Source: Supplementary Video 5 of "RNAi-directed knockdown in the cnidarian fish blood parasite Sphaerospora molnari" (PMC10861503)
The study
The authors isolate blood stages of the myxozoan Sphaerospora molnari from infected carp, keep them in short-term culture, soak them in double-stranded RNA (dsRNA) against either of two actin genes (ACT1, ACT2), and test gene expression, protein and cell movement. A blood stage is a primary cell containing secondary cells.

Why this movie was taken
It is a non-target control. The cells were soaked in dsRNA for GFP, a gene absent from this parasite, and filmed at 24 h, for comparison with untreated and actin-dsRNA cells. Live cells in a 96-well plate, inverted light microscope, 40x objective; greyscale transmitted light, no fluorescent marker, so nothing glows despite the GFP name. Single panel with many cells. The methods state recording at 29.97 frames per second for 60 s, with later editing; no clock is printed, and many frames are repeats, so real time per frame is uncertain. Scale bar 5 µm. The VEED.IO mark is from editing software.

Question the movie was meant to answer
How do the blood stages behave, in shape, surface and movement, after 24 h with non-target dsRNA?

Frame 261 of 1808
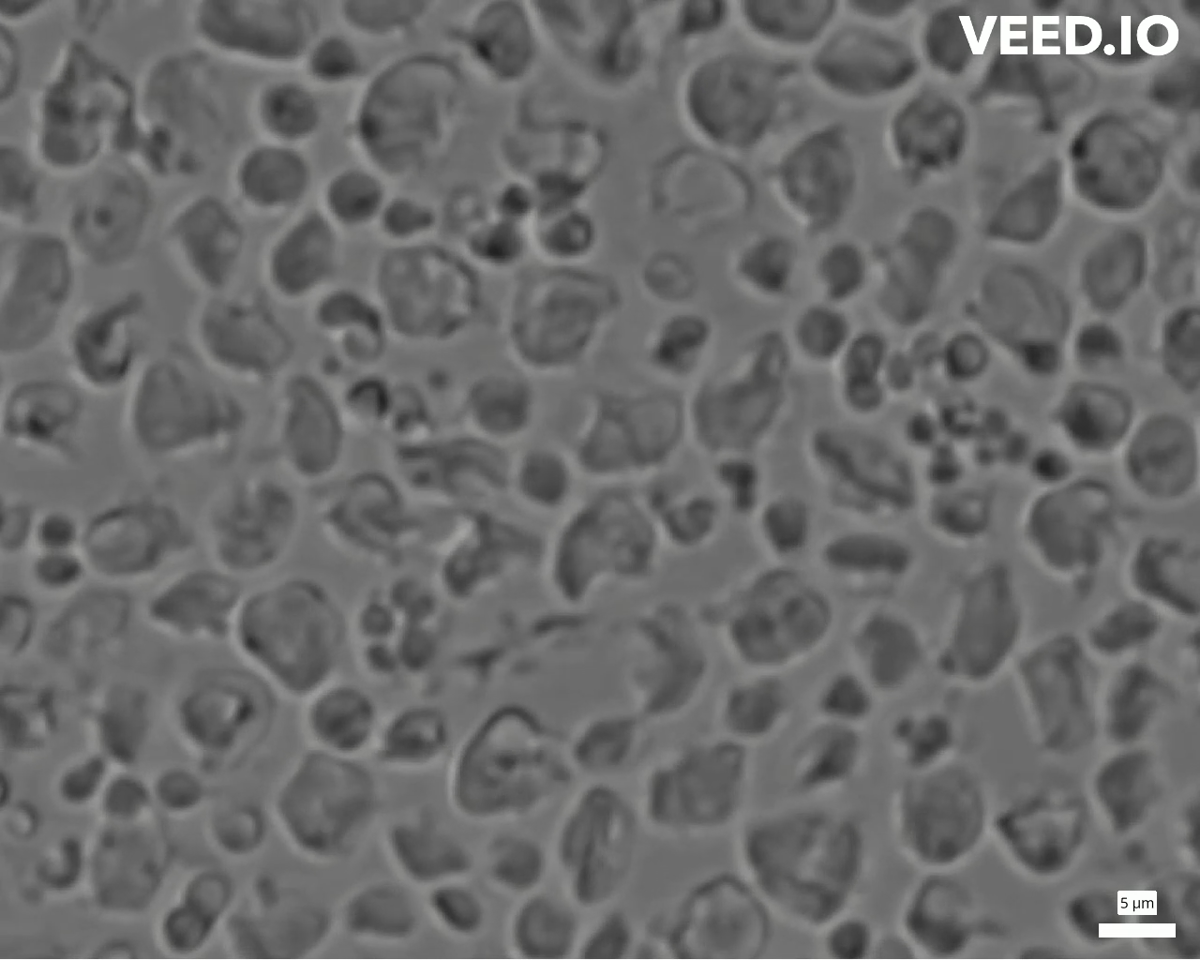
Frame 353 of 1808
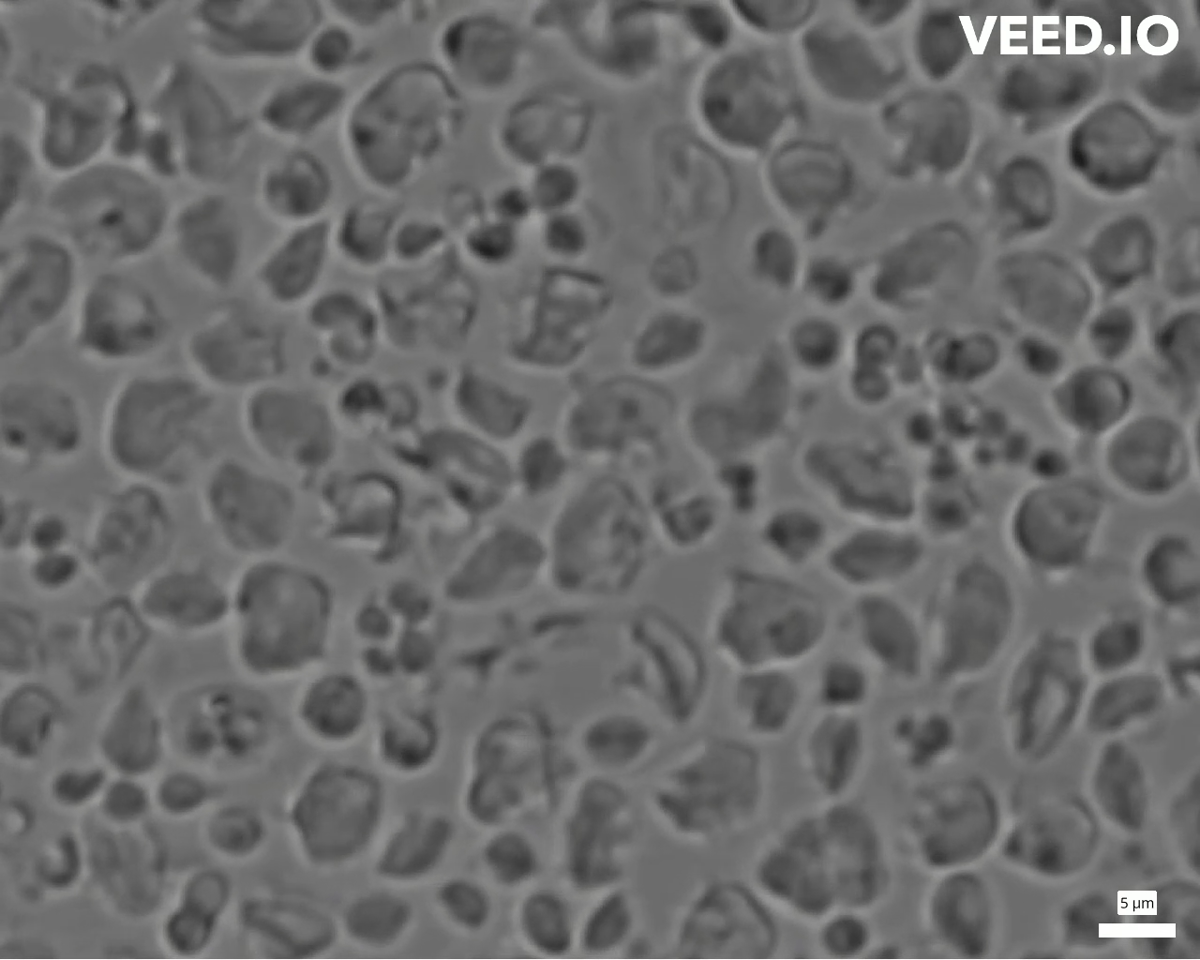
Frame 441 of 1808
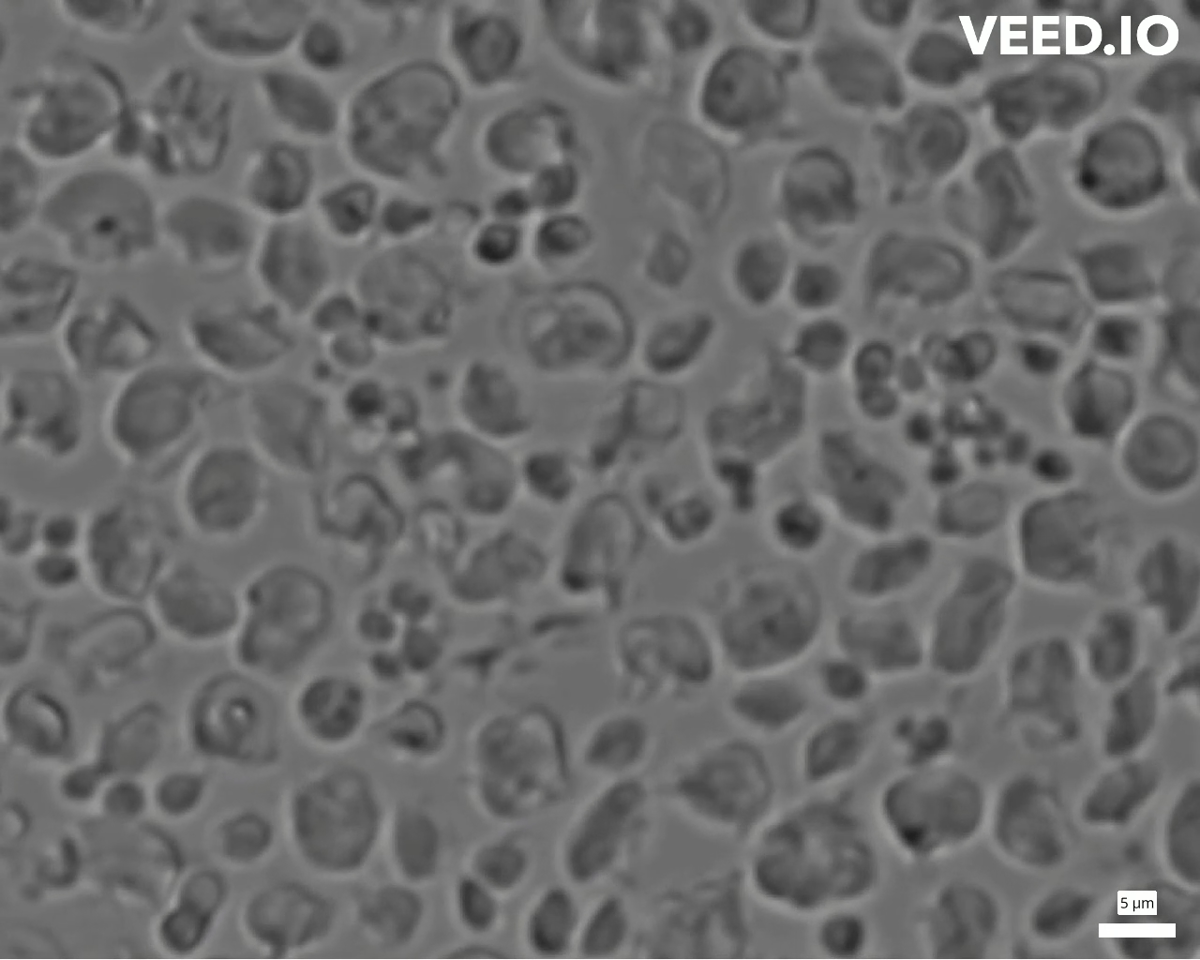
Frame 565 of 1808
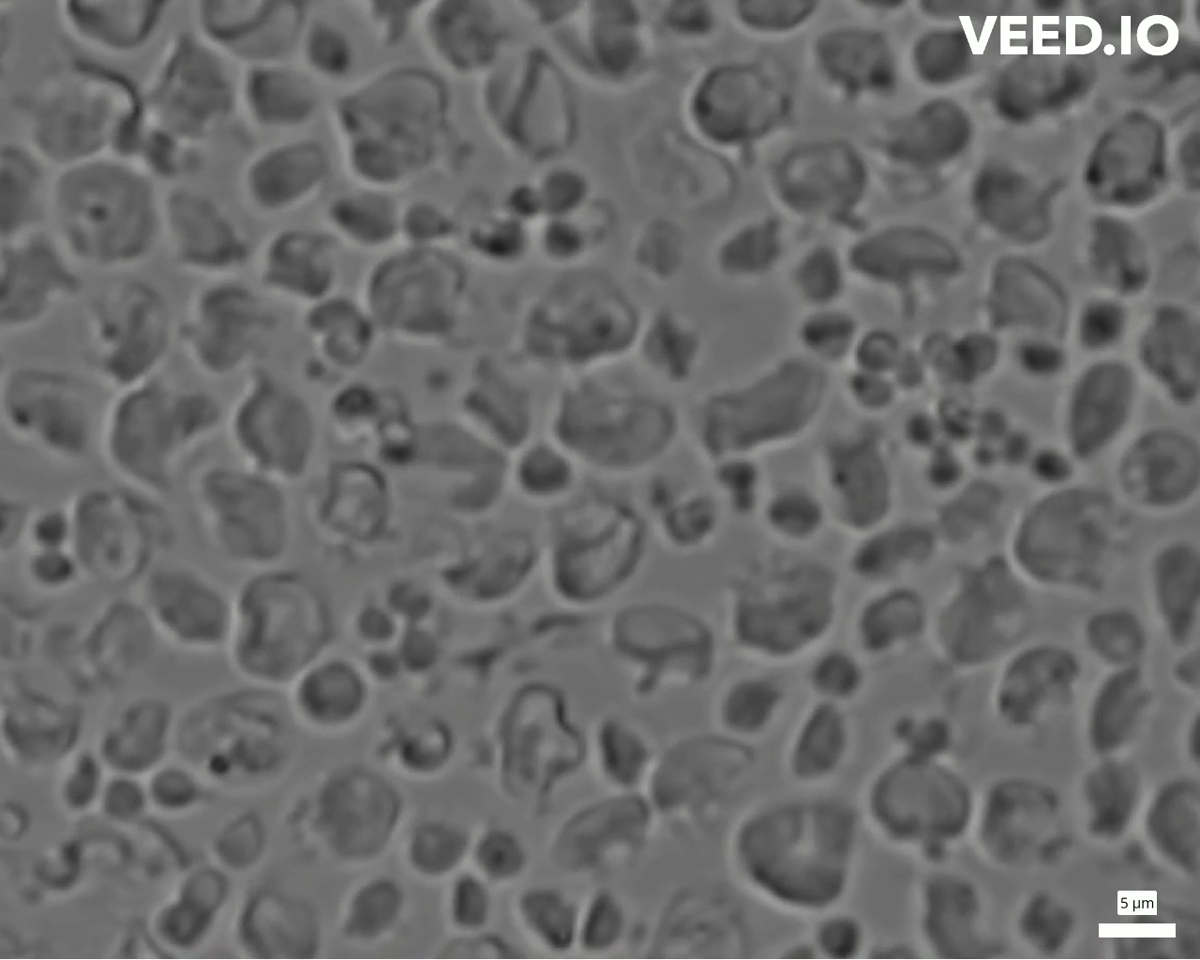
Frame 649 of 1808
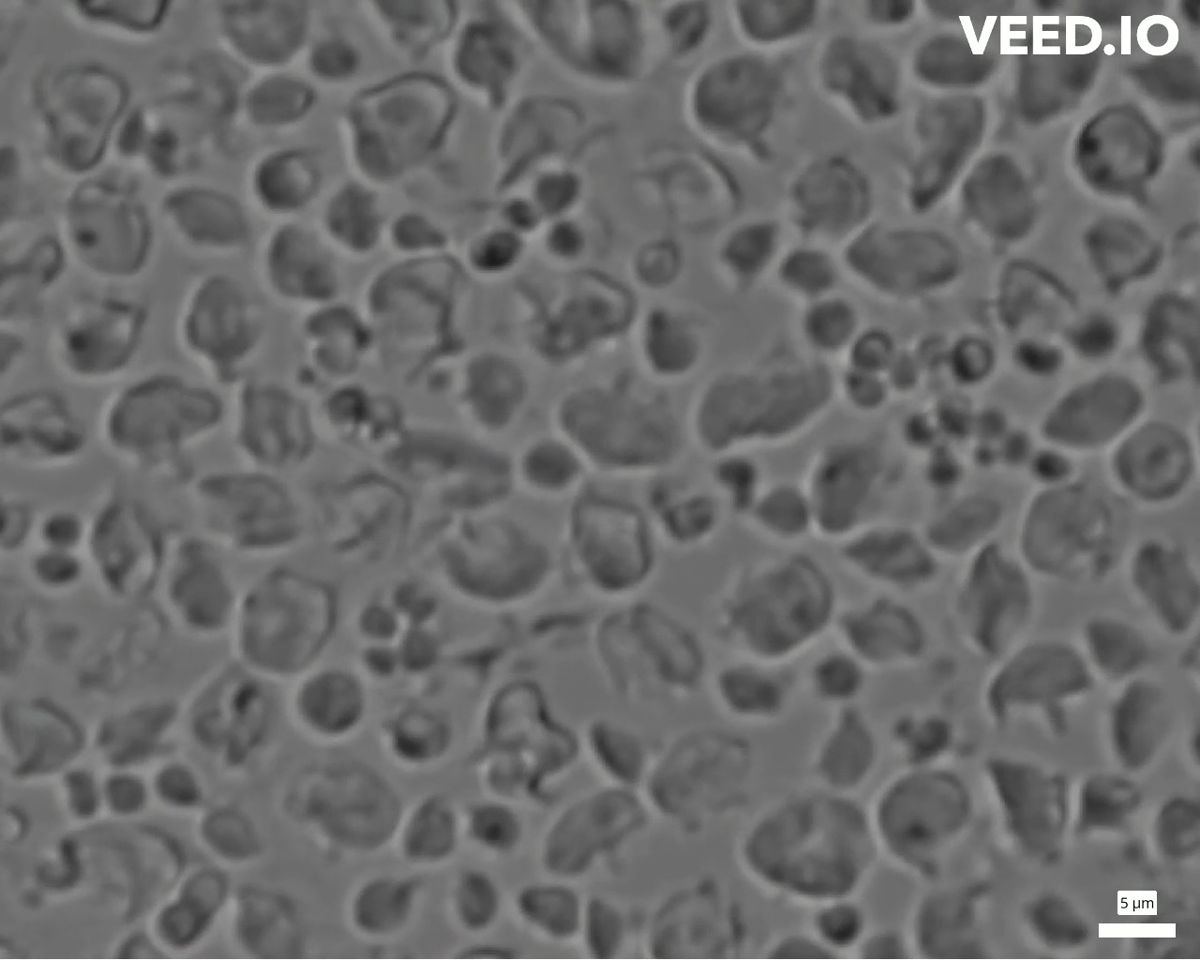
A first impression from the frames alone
The fold-forming sector drifts slowly around the cell while individual folds come and go quickly. Frames show: the cell is mostly smooth at 117-155. Folding then sits at the lower right (413), right (516-725), lower right (774), upper right (877-1161), top (1186-1495), and right again (1547-1805), with the lower left usually smooth. The notes describe a fixed active side; the samples suggest a sector that sweeps roughly a quarter turn and returns over hundreds of frames, while single folds last about 16-20 frames. Inference: there may be two clocks, a fast actin fold cycle and a slow polarity cue, or a fixed patch carried by slow rocking of the cell.

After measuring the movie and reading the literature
One parasite's folding side outlasts single folds
In one fish-parasite cell, the side making surface folds stayed roughly the same for longer than one fold lasts and then wandered, but two other cells gave only weak hints and we cannot tell a moving patch from a turning cell.

Blood stages of Sphaerospora molnari tumble by throwing out and reabsorbing folds of the primary cell membrane. The first reader proposed that in one control cell the folds come from a sector that outlives single folds and slowly sweeps round the cell.

The first half holds for that cell, and for 1 of the 3 cells I could score usefully. With order and orientation hidden, fold directions close in time agreed: mean cosine about 0.55 up to 120 frames, 0.40 up to 240, near zero at 240-900. A second blinded pass on gradient images, which reduce shading, gave 0.81 within bursts and 0.27 between, p=0.0015, from four bursts. Single folds last 0.5-1 s in the literature; I did not measure them here. A second cell in this movie and one in Video 6 gave trends only (p=0.076 and 0.085).

The second half, a slow quarter-turn sweep and return, is not confirmed. Folds were already on the east side in the supposedly smooth opening. The side then wandered irregularly, and my two passes disagree on part of the path. Automatic edge measures do not settle it: they disagree on direction, the cell interior shows similar directional excess, and recentred edge speed does not match my scores. The evidence therefore rests on one scorer.

Oblique light brightens the lower-left halo across the field, which helps that side look smooth. It very probably spoiled my first Video 6 scoring. It cannot by itself make a direction wander.

The cause is untested. Internal texture suggests the cell turned by roughly half a revolution. Correcting for this left short-term persistence unchanged and reduced overall alignment, and sector steps barely followed rotation steps (r=0.18-0.19). That leans against a patch carried rigidly by the body, but turning out of the plane is invisible and texture decorrelates quickly. Two clocks, a polarity cue and crowding all remain untested. ACT1-knockdown cells were not scored.

The source paper, in the text and figures I opened, does not analyse fold position; Figs 2 and 3 were not opened. The founding paper reports folds on different sides and no leading edge. In the related Ceratonova shasta, a blebbing pole that sometimes shifts sides is published. What is left is a tentative single-cell case with a different protrusion.

A by-product may matter more to users of these data: Supplementary Videos 3 and 6, labelled as different controls and times, show the same recording at all four frames compared.

Next: 3D imaging with a landmark in the primary cell, and many cells scored by two people.

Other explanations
(1) Fixed patch carried by body rotation. For: the cell turns, and published MFIT is fold-driven rotation. Against: r=0.18-0.19 and no gain in the body frame. Not excluded because tumbling is 3D. About 0.35.
(2) Slow polarity signal moving over the surface ('two clocks'). For: weak coupling to measured in-plane rotation. Against: one cell, no marker, poor rotation tracking, 2 other cells not significant. About 0.15.
(3) Crowding by neighbours limits where folds can extend. For: the field is dense and the cell moves tens of pixels. Not tested. About 0.2.
(4) Oblique-light artefact. For: field-wide shading R 0.29 in main and 0.30 in Video 6; it very probably produced the near-fixed 176 and 144 deg in my first Video 6 scoring. Against: the main cell's direction changes under fixed light, and persistence recurs in shading-reduced images. Likely contributor to 'lower left smooth'; about 0.1 as full cause.
(5) No persistence, scorer bias or chance. For: 2 of 3 cells not significant, cos 0.56 between passes, automatic edge measures disagree. Against: p<=0.0015 in both passes of the target. About 0.2.
(6) Repeated or spliced frames. Against: every kept frame in the crop differs from the last, with no jumps. Real time per frame stays uncertain.

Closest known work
Nearest: PMC6843538 (opened, passages read), the myxozoan Ceratonova shasta. Polarised stages bleb mainly at one pole with several overlapping short-lived blebs; the blebbing pole is sometimes found to shift to another side; circus blebs circle the cell in 19-27 s. Same: persistent active pole that later moves. Differs: blebs, not membrane folds; another species.
PMC5159882 (opened, passages read), the same species. Folds retract in 0.5-1 s, new folds emerge in another area, folds form simultaneously on different sides, no leading edge. Same: fast folds, changing site. Differs: reports no lasting sector.
PMC4328143 (not opened; search abstract only): polarised stable-bleb cells in zebrafish embryos; remote.
Left as new: only a tentative measurement, in one S. molnari cell, that fold direction is remembered longer than a fold lasts.

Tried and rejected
Threshold segmentation and two polar contours leaked or cut off the bright vacuole; the third was good in most checked frames, with misses (e.g. 533, 625, 705, 737). Edge speed, roughness and band-change directions disagree, and the interior also beat the null. Dark-rim, halo, edge-sharpness and recentred-speed proxies failed or matched only weakly. First Video 6 scoring (2 cells) was rejected: both followed the illumination axis. Second scoring lost crops that were off-centre or had no clear fold (35 of 48 scored). Internal rotation passed a synthetic 10-degree check but real texture decorrelates too fast for a decisive test.

